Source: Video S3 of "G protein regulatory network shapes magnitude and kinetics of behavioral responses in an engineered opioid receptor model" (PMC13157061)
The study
The authors express mouse mu-opioid receptor throughout the C. elegans nervous system (strain "tgMOR"), apply the opioid fentanyl to worms swimming in liquid, and test how G proteins and their RGS regulators affect locomotion.

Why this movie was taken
It is the vehicle (no drug) control for a matching fentanyl movie. Two adjacent wells are seen from above, four young adults per well, in 40 µl assay buffer (M9 + 0.01% Tween-20). Left: tgMOR. Right: tgMOR; goa-1(bgg216), carrying a CRISPR frameshift (L81fs) in goa-1, the gene for the worm Gαo protein. Ordinary light view by stereoscope camera or phone camera (which one is not stated); no fluorescent marker is shown. The printed label says 10 minutes after addition of assay buffer. The clip is described as 20 s long; the frame interval is not given, nor is it stated outright that playback is real time. The scale bar is labelled 200 pixels; no physical size is given.

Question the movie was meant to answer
How do worms of each genotype move in liquid without drug?

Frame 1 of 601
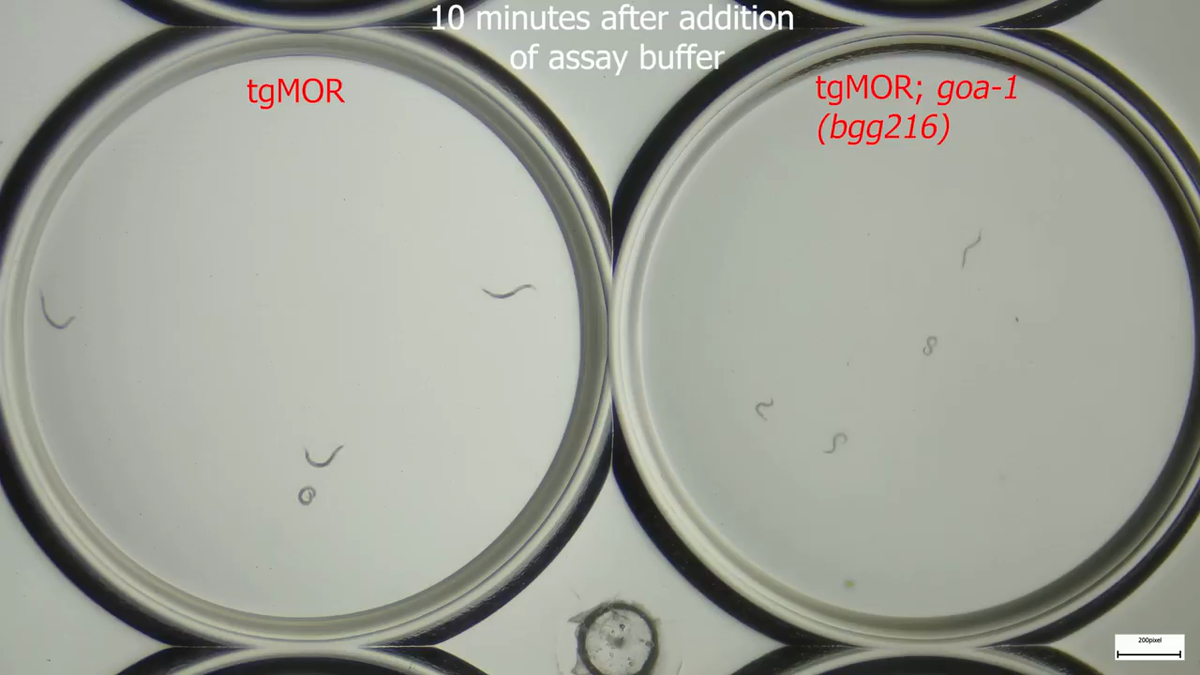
Each worm is a muscular tube driven by a small motor circuit. Cholinergic motor neurons contract body-wall muscle on one side while GABAergic neurons relax the opposite side, and in liquid this alternation normally produces thrashing, with C-shaped bends that flip from side to side. From other work, GOA-1 (Gαo) restrains the circuit: it opposes the EGL-30 (Gαq) pathway and limits acetylcholine release, so goa-1 loss typically gives hyperactive worms with exaggerated bends. Mammalian mu-opioid receptor signals through Gi/o proteins, making GOA-1 a likely route by which fentanyl would quiet these animals. Here there is no agonist, so the wells report what the transgene and the goa-1 frameshift do to movement by themselves.

Ten minutes into buffer, three tgMOR worms hold smooth, shallow C- or S-shaped curves, as swimmers would mid-stroke, and the fourth is curled into a closed ring. The goa-1 worms look shorter and thinner, and most bend more tightly, one into a figure-eight, which fits stronger muscle drive. Their smaller size may be part of the mutant phenotype or a difference in growth stage. A single posture cannot give beat rate or distinguish active bending from a held coil, so whether the ringed tgMOR worm is paused or mid-movement remains open.

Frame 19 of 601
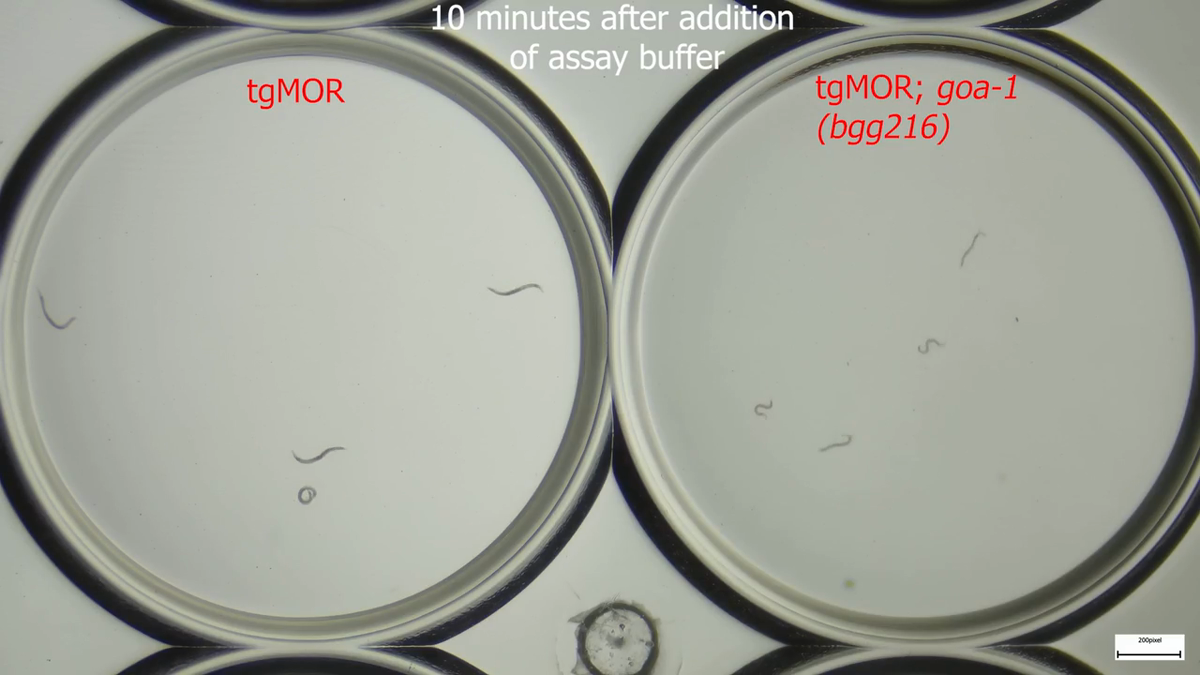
Two tgMOR worms are swimming, with their motor circuits switching contraction from one side of the body to the other. The worm nearest the shared wall goes from a shallow C to its opposite and back in 16-18 frames. If the 601 frames span 20 s in real time, this is 0.5-0.6 s, or 1.7-1.9 Hz, close to normal thrashing in other work. The one beside the ring beats more slowly: its U becomes the opposite arch by about frame 13, and it has not yet returned to the U. Receptor expression without agonist therefore does not prevent a normal-looking rhythm.

The ringed tgMOR worm keeps its coil and the one by the outer wall barely changes its curve, so both are probably in quiescent pauses, which swimming worms can enter spontaneously.

The goa-1 worms change shape less regularly: the figure-eight stays folded until about frame 13 and then opens into an S, its lower neighbour extends from tight bends, and the other two shift slightly. Deep bends without faster alternation would fit excess excitation that slows switching between sides, but this interval is too short to establish beat rate.

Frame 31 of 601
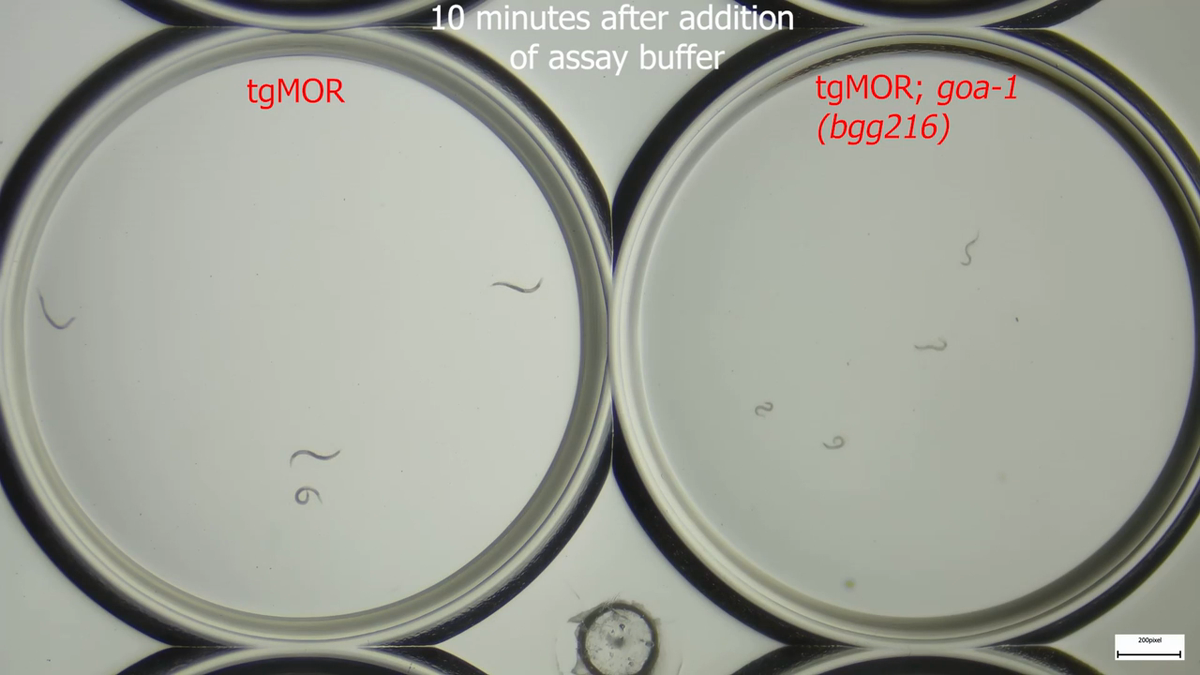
The two swimming tgMOR worms pass a bend along the body, so muscle segments contract in sequence rather than all together. In the worm near the shared wall, the bend begins toward the wall-side end, forms a mid-body arch, then reaches the far end as an opposite bend follows. Its fellow swimmer does the same in the other direction. In other work, stretch-sensitive B-type motor neurons relay such bends from head to tail, so each bend probably starts at the head, though heads are not resolved.

The shared-wall worm switches sides in 8-10 frames, near 1.6 Hz if playback is real time, while its fellow needs about 12, near 1.25 Hz. Siblings therefore beat at different rates.

The ringed tgMOR worm slowly frees one end, which weakens the pause reading; the outer-wall worm stays nearly still.

All four goa-1 worms reshape: one curls from a hook into a near-ring, and the uppermost starts a deep bend at the end facing its wellmates. Strong bending without uniform alternation still fits excess motor excitation.

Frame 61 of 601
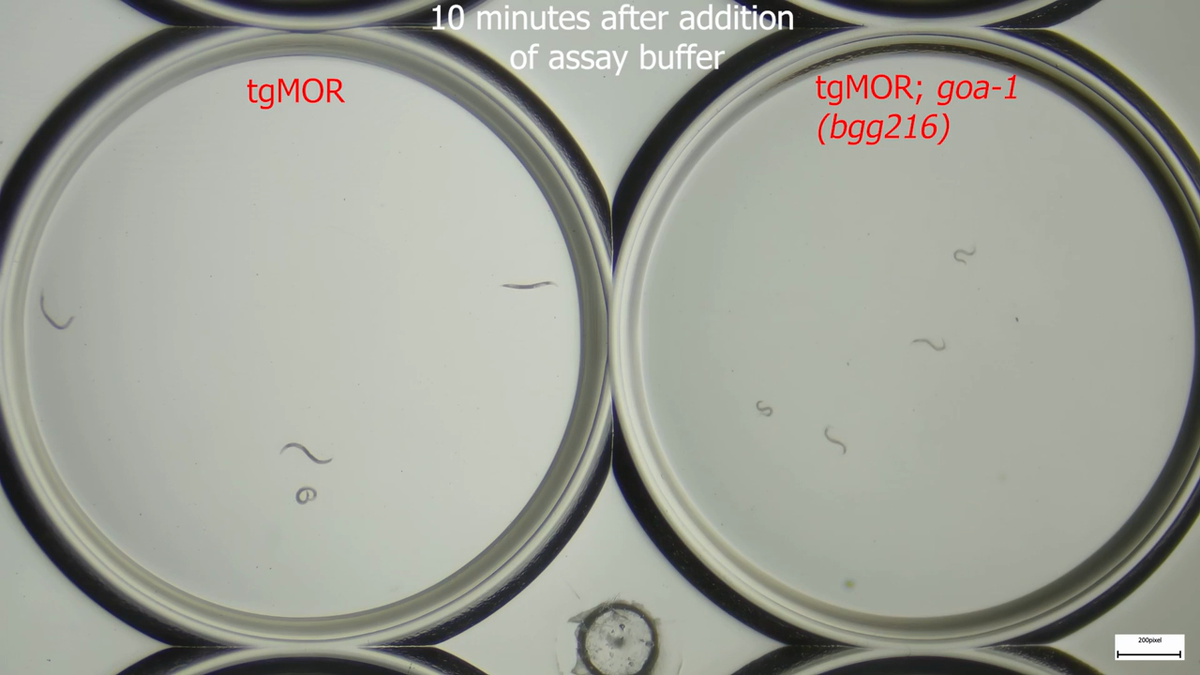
One tgMOR swimmer is damping its rhythm while its neighbour keeps beating. The worm near the shared wall flattens by about frame 45 to an almost straight body and hardly bends again, so its motor circuit has probably stopped alternating drive, leaving muscle tone balanced between sides. This may be the start of a spontaneous pause. The swimmer above the ring passes through one deep bend and then its opposite in about 28 frames, near 1.1 Hz if playback is real time.

The ringed worm extends its freed end, then draws it back into the coil, so it is bending slowly rather than paused; the outer-wall worm stays nearly still.

All four goa-1 worms keep moving. The uppermost passes successive deep bends outward from the end facing its wellmates while its body shifts slightly the opposite way, so this end is leading. The leftmost curls its outer end over and passes that bend along its body. The lowest holds a near-ring for about 15 frames, then unwinds into an S within the next 10. Such prolonged bends fit excess excitation delaying side switching, while the absence of pauses would fit lost Gαo restraint, though this sample is brief.

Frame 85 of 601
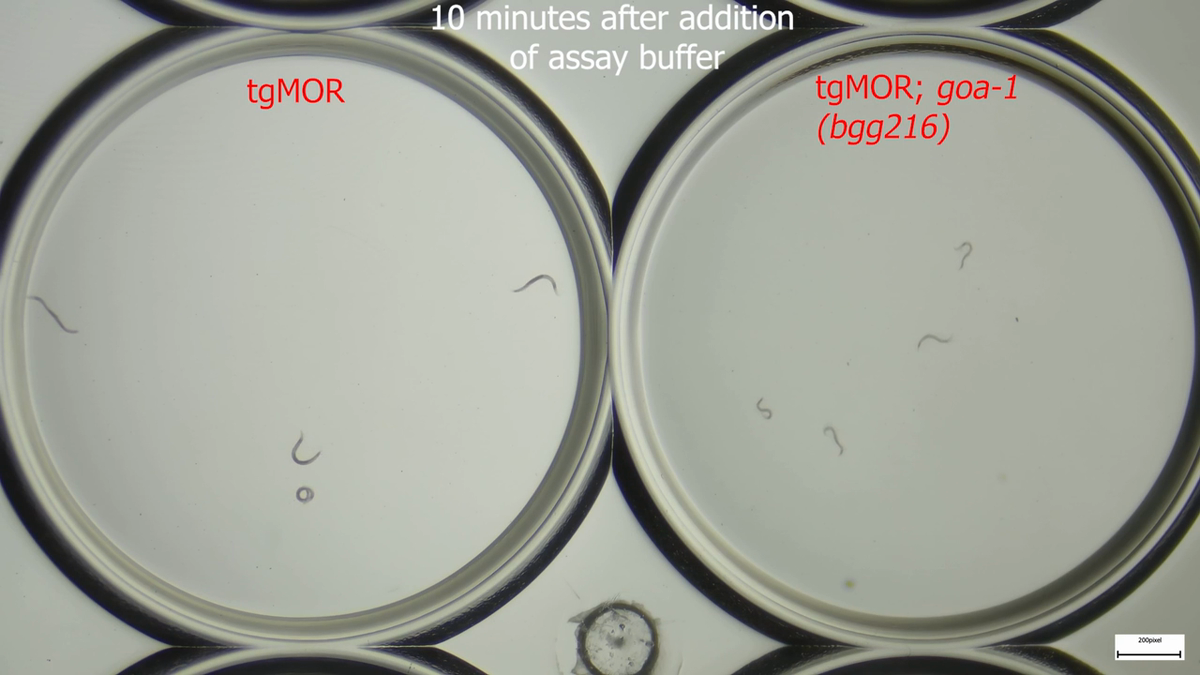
The worm near the shared wall resumes rhythmic bending at once, so its straight posture was at most a very brief interruption, not the start of the pause I suggested. It arches one way, then the other, and nearly completes the cycle by frame 85. That takes about 18 frames, or 1.7 Hz if playback is real time, its rate before the interruption, so the rhythm restarts at its old tempo.

Its fellow swimmer breaks rhythm instead: one end curls until the body almost closes, then opens into a U, probably a steering turn like the omega bends of crawling worms. The outer-wall worm unbends from a J to a shallow S, so it is not fully quiescent, while the ringed worm stays coiled.

Among goa-1 worms, the central one reverses from a U to an arch in about 14 frames, roughly 1 Hz. Side-to-side switching therefore survives the mutation. The uppermost ends its run of bends by curling the far end into a tight coil, held for about 15 frames before it opens. The smallest S-shaped worm changes little, which weakens the idea that goa-1 animals never slow.

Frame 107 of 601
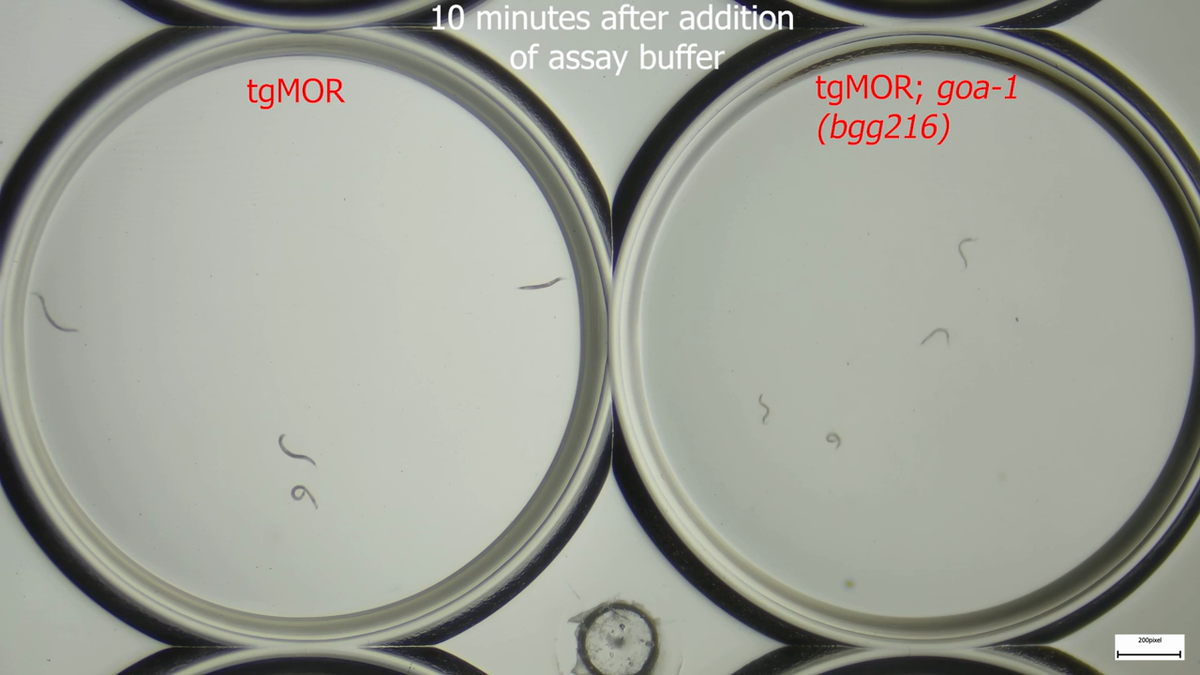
Regular swimming has returned in one tgMOR worm after its probable turn. The worm above the ring opens its U into an S within a few frames, then forms the opposite arch. That bend travels toward the end nearest the ring while a new one starts at the far end. This repeated order supports one-way relay along the motor circuit, with the far end probably the head. Going from one side to the other takes about 16 frames, so it runs slowly, near 1 Hz if playback is real time.

The worm near the shared wall makes one reversal in about 10 frames, then flattens and stays almost straight from about frame 100, so its drive is intermittent. The ringed worm extends one end but keeps its loop, suggesting local relaxation beside sustained contraction. The outer-wall worm begins to alternate, passing from a shallow S to an opposite bend by frame 103.

The uppermost goa-1 worm now starts its bends at the end that had just coiled, opposite to its earlier run. Its motor circuit has switched direction, so the sequence was probably a backward swim, a turn, then forward swimming. In other work goa-1 mutants reverse and coil more often (PMC8947233). The central worm alternates at about 1 Hz. Its lower neighbour coils by frame 92 and tightens into a near-ring.

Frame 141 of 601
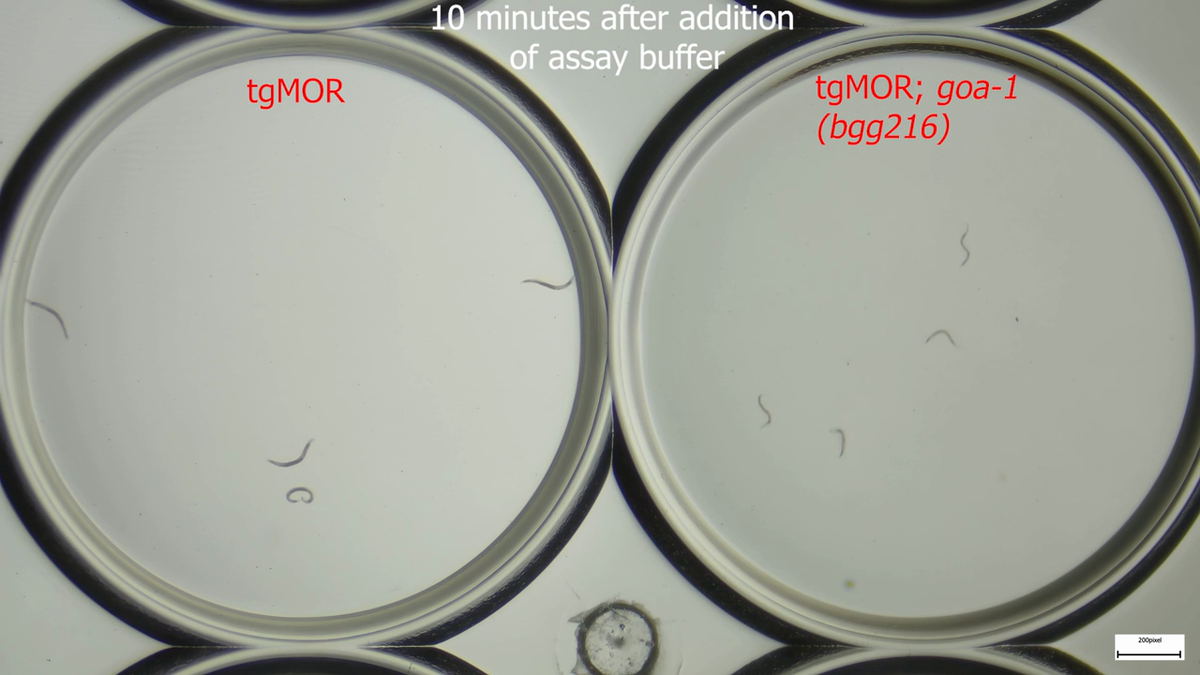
One tgMOR worm makes a second steep turn, and its swim bends resume on a new body axis. The worm above the ring draws its probable head end into an almost closed loop by frame 118, opens through a U, and forms the opposite bend by frame 135. A strong one-sided contraction probably reoriented it, supporting the steering interpretation. Its neighbour by the shared wall resumes beating by frame 113, with a cycle of about 20 frames, or 1.5 Hz if playback is real time.

The less active tgMOR worms also change. The outer-wall worm has settled into shallow alternating bends every 24 frames or so, near 1.25 Hz, so its near-stillness was temporary. The ringed worm relaxes into an open C without switching sides.

The central goa-1 worm completes roughly one cycle in about 30 frames, near 1 Hz, while its lower neighbour stays tightly bent until about frame 130, then uncoils. Persistent contraction or delayed side switching could explain that hold. The smallest worm takes up a slow rhythm, with bends now entering from the end facing the lowest worm, so its earlier low activity was not sustained and its bend direction has also switched.

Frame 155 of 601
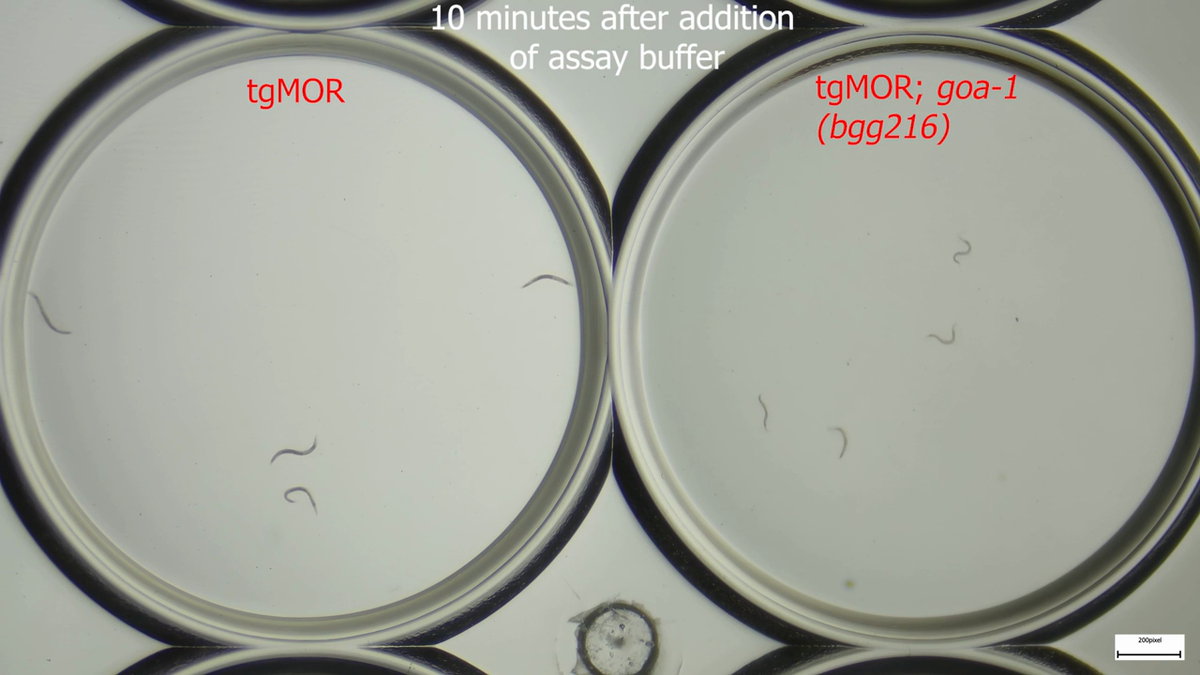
Three tgMOR motor circuits are now alternating together. The outer-wall worm's arch becomes the opposite bend in about 12 frames, near 1.3 Hz if playback is real time, and the shared-wall worm switches in about 10. The worm above the ring flips the end away from the well's outer wall first. Its arch then moves toward the other end while the leading end reverses again, about two-thirds of a cycle in 14 frames. The repeated direction of travel supports relay along the body.

The ringed worm straightens one end within about seven frames but keeps the other hooked. Excitation has probably fallen locally, so its slow bending looks regional rather than a whole-body block.

The central goa-1 worm goes from arch to U in about 16 frames, slower than the tgMOR swimmers. The uppermost tightens into a deep S, and these bends start at its trailing end, so it is probably backing again. The lowest bends from nearly straight into a C and the leftmost turns its S into a C. Losing Gαo therefore shows no faster beat here; bends are deeper, and in the uppermost their direction is less stable.

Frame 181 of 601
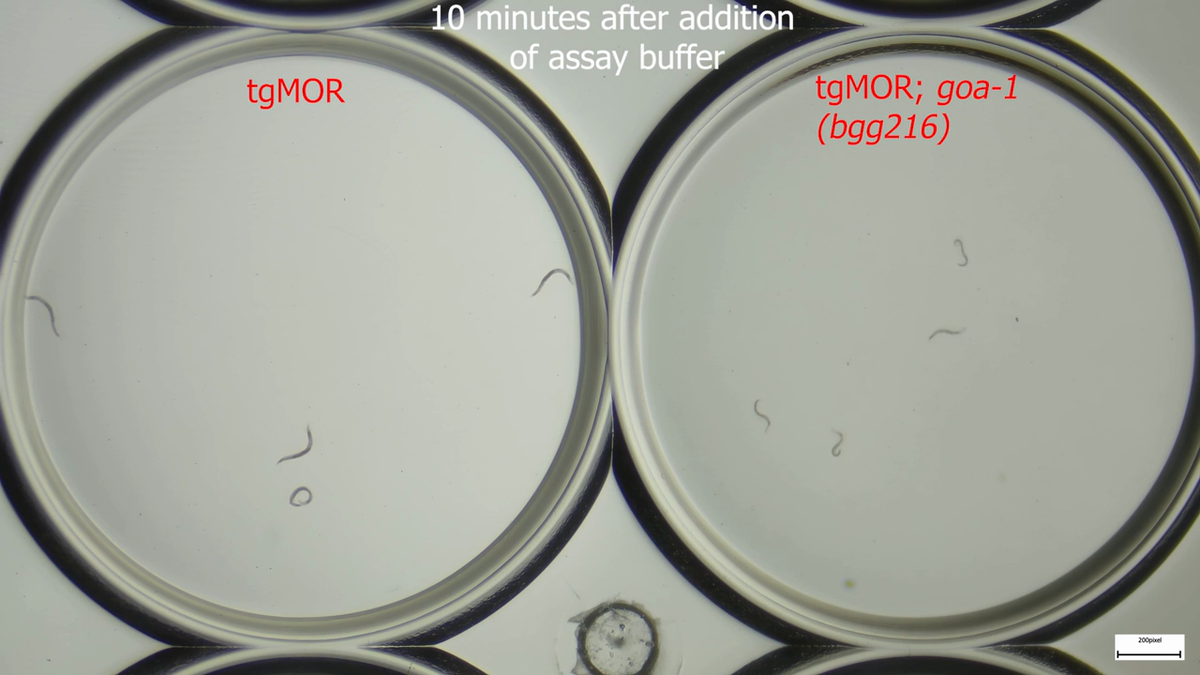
The coiled tgMOR worm contracts quickly but does not switch sides. It closes from a hook to a ring by about frame 168, as fast as a swimmer's half-stroke, then holds it to the end. Its muscle is therefore not sluggish as "slow bending" implied; drive probably stays biased to one side, or relaxation there is incomplete.

The other tgMOR worms keep alternating. The worm above the ring repeats its bends every 20 frames or so, about 1.5 Hz if playback is real time. The shared-wall worm takes about 28 frames, flattening mid-stroke before completing its opposite bend, so cycle timing varies within one animal.

All four goa-1 worms reshape, including the lower two. The central one reverses from U to arch in roughly 18 frames, slower than tgMOR. The uppermost keeps passing tight bends from its trailing end until about frame 177 and slips slightly backward, then its far end curls over and stays curled. This repeats its earlier sequence of backward bends followed by coiling, like the reversal and omega turn that crawling worms use to reorient (PMC4653917). Stronger local muscle drive could explain why several bends fit into so short a body.

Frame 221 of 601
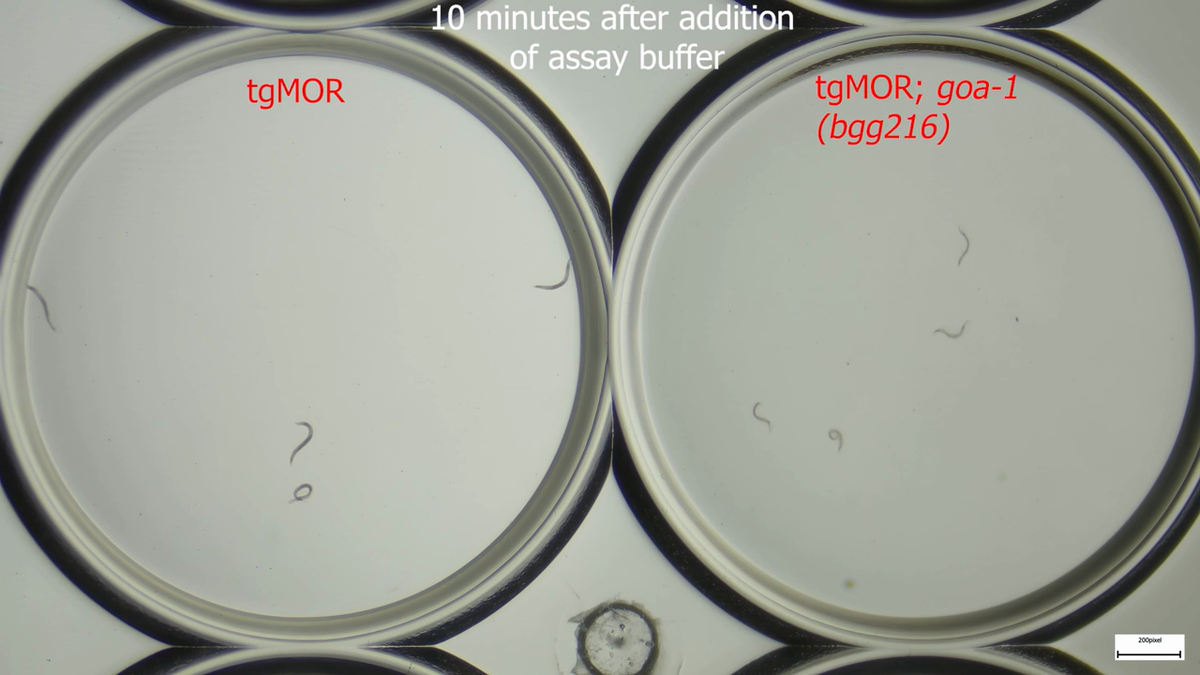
The tgMOR motor circuits now keep a steady rhythm in two worms. The worm above the ring and the outer-wall worm each return to nearly the same bend at frames 201 and 221, a 20-frame cycle, or 1.5 Hz if playback is real time. The shared-wall worm also completes one 20-frame cycle, then goes almost straight around frames 208-214 before bending again. It repeatedly touches the wall, so contact could be interrupting its rhythm through touch or stretch feedback. The ringed worm slides one end across its body until it projects from the coil, still without switching sides, so it remains active but biased.

The goa-1 worms bend deeply. The central one goes from U to arch to U in about 31 frames, near 1 Hz, slower than its tgMOR counterparts here but even. The lowest uncoils, extends and recoils. The uppermost keeps its leading end curled until about frame 197, then opens into a long swimmer-like curve and passes bends back from that end as it moves forward. The coil therefore again sits between backward and forward swimming. That fits a turn, and its length could also reflect excess excitation that delays release.

